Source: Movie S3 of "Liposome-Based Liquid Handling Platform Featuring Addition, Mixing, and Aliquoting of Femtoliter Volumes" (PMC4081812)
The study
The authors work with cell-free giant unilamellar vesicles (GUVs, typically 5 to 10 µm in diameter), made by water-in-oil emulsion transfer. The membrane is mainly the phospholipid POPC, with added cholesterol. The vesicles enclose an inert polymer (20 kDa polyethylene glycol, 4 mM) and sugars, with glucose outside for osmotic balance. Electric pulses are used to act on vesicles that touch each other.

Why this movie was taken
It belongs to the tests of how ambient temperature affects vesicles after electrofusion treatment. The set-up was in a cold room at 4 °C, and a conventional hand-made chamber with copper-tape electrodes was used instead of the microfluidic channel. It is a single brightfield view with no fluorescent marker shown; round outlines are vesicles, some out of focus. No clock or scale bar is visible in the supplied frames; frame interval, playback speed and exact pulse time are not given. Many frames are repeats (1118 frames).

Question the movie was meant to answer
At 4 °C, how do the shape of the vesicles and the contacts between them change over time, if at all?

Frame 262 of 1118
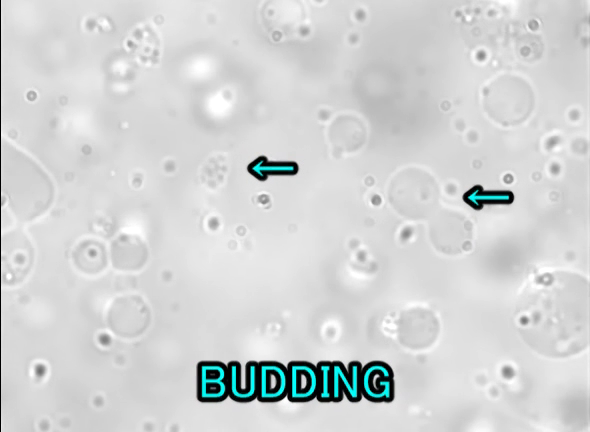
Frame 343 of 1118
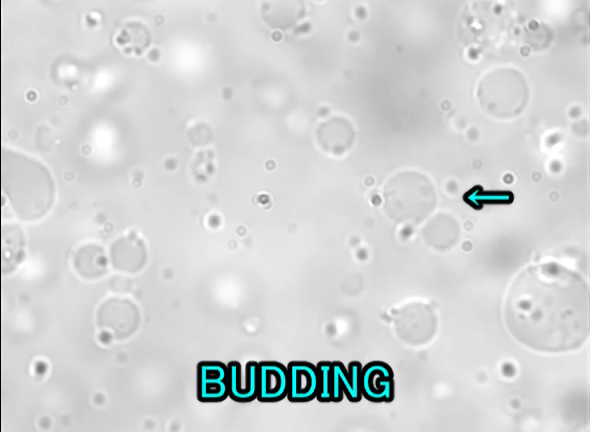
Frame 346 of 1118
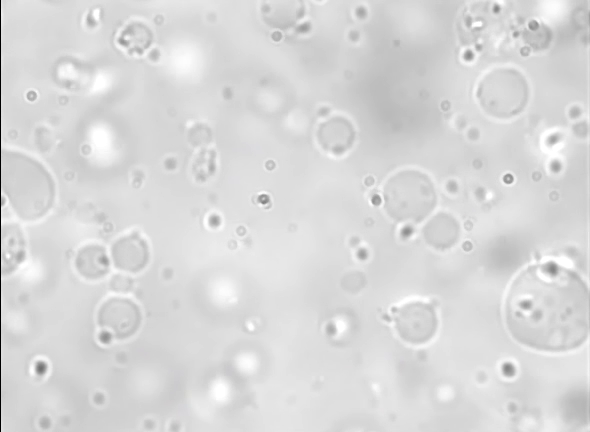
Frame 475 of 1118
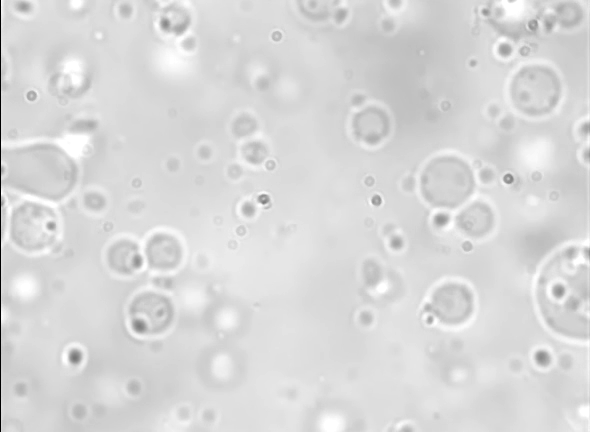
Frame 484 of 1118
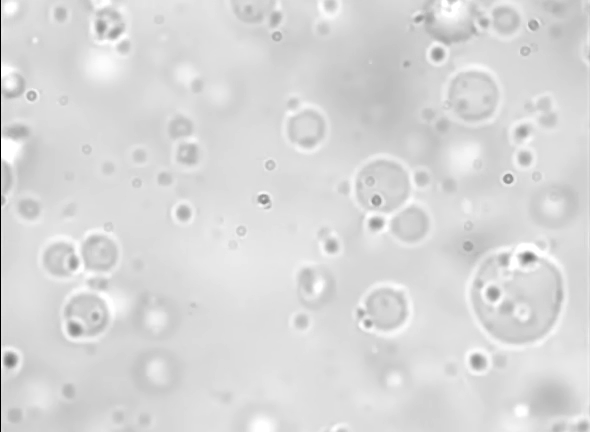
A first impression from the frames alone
A budded neck appears to close, reopen to a wide waist and close again. Frames show a pinch by about 262 and two outlines meeting along a border around 475–595. The visible part then has a continuous waisted outline with no border at about 685–875, and a border crosses it again from about 960. If real, a neck stayed uncut for hundreds of frames and its closure was reversible, unlike the neighbours that parted. The far side is out of view, and rotation or focus could mimic part of this.

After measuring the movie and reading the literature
A pinched vesicle neck appears to reopen
In one giant lipid vesicle, a neck that had pinched down to a border later shows a smooth borderless waist and then a border again, so the pinched neck may have reopened, although the moment of reopening is out of view.

A giant vesicle with spare membrane can pinch into two spheres joined by a tiny neck. The authors report that cold cuts many such necks. One vesicle at the left edge of this movie, of three budded objects followed, seems to do something else. First, what is missing: the moment of reopening is out of view, half the object lies outside the frame, and nothing here tests whether the two interiors were connected or what the temperature was.

The early part is clear. The neck is open at frames 213-231, its outlines cross by about 263, and a border separates the lobes from 333 to 475. At 451-475 the lower lobe is a nearly complete circle, with a third vesicle beyond it. The field then jumps. Neighbours end up 32-37 px to the left and the lower lobe's right edge 31-32 px to the left, so this is very probably the same lobe, and the third vesicle should be off-frame. Until about 690 the contact sits at or beyond the edge; the apparent border there is two outer walls beside a wedge of fluid, which corrects the first reader.

From 709 the contact is in view as a smooth waist. The lower lobe is a cone with a nearly straight shoulder. The line across the junction is about a quarter as dark as the vesicle's own wall during 741-841, equals it at 903-961 and exceeds it later; three column choices agree, though next to a dirt speck the open value is higher. Focus is not the cause for 705-821, where a neighbouring contact stays visible, but that contact fades at 821-887, so the closing time is uncertain.

Two touching spheres, however turned, do not project as a cone with a smooth waist, so I read 709-820 as truly open (0.85), with a closed or very narrow stage before and after. The full cycle through one neck is about 0.6, because an off-frame neck is not excluded.

Figure 3 shows only another pair and labels budding 30 °C and fission 4 °C. Cooling may thus fall in the unlabelled middle, and shrinking membrane could pull an uncut bud open. This is inference, and the two other objects did not reopen.

Reopening of closed necks is established: lowering spontaneous curvature opens them, light-made buds are readsorbed, and slow cooling turns dumbbells back into spheres. What remains is one partly visible example in a new setting. Movies S1 and S2 show no repeat but are not cooling tests.

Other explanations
1. Rotation or tilt of a closed pair (0.15). For: the notch moves outward and the pair moves at 440-600. Against: spheres project as circles with a cusp or overlapping arcs, not as a straight-sided cone with a smooth waist.
2. Wrong neck or wrong vesicle (0.1): the third vesicle, or an off-frame neck, supplies the open waist. For: 477-560 gap and hidden far side. Against: neighbour displacement predicts the lower lobe where it is found and puts the third vesicle off-frame. An off-frame neck is not excluded.
3. Focus hides the border (0.05). Against: strong walls and a visible neighbouring contact at 705-821. For: soft focus at 821-903 affects closing time.
4. A second pulse re-fused cut daughters (0.05). Against: no other pair is seen to fuse and none is described after budding. A focus pass at 681-707 and unknown frame interval limit this.
5. Late border is lobe overlap with the neck still open (0.15, last stage only). Against: the lobe becomes round and the line is as dark as or darker than a wall.

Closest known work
Nearest: PMC7021675 (opened): POPC/POPG/cholesterol giant vesicles; closed necks opened when bound protein, and so spontaneous curvature, was lowered. Same: a closed, uncut neck reopens. Differs: controlled protein binding, no cooling, no electrofusion or inner polymer.
PMC6096984 (opened): light-driven budding with a thin neck, bud readsorbed in about 2 min, ten cycles. Differs: photoswitch.
PMC6906453 (opened): dumbbells made by heating return to spheres on slow cooling; fast cooling with shear cuts them. Differs: gel-phase transition, flow.
PMC9224789 (opened): review, temperature-driven area change and cyclic division.
PMC4390873 (opened): single-component vesicles reach the two-sphere limit without fission.
PMC10784401 (opened): theory of neck stability, short-lived opening of closed necks.
Left as new: only the setting, one PEG-filled electrofused vesicle in a cooling experiment meant to cut necks; not found in ten searches of open papers.

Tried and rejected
Right-contour trace jumped onto a fixed dirt ring, so notch positions were not used. Contact lines at x 8-12 px in 599-681 (ratio 0.96-0.98) are two outer walls beside a wedge, not a septum. Whole-field phase correlation gave one uncertain -69 px step over the jump; replaced by template matching of the neighbours. In a check some edge peaks landed on other bright objects (rows 225 and 232 at 579, row 225 at 475, row 240 at 595) and were not used. Pure focus loss rejected for 705-821 only. The idea that reopening explains the 7 of 15 undetached vesicles was dropped: one event cannot support it.

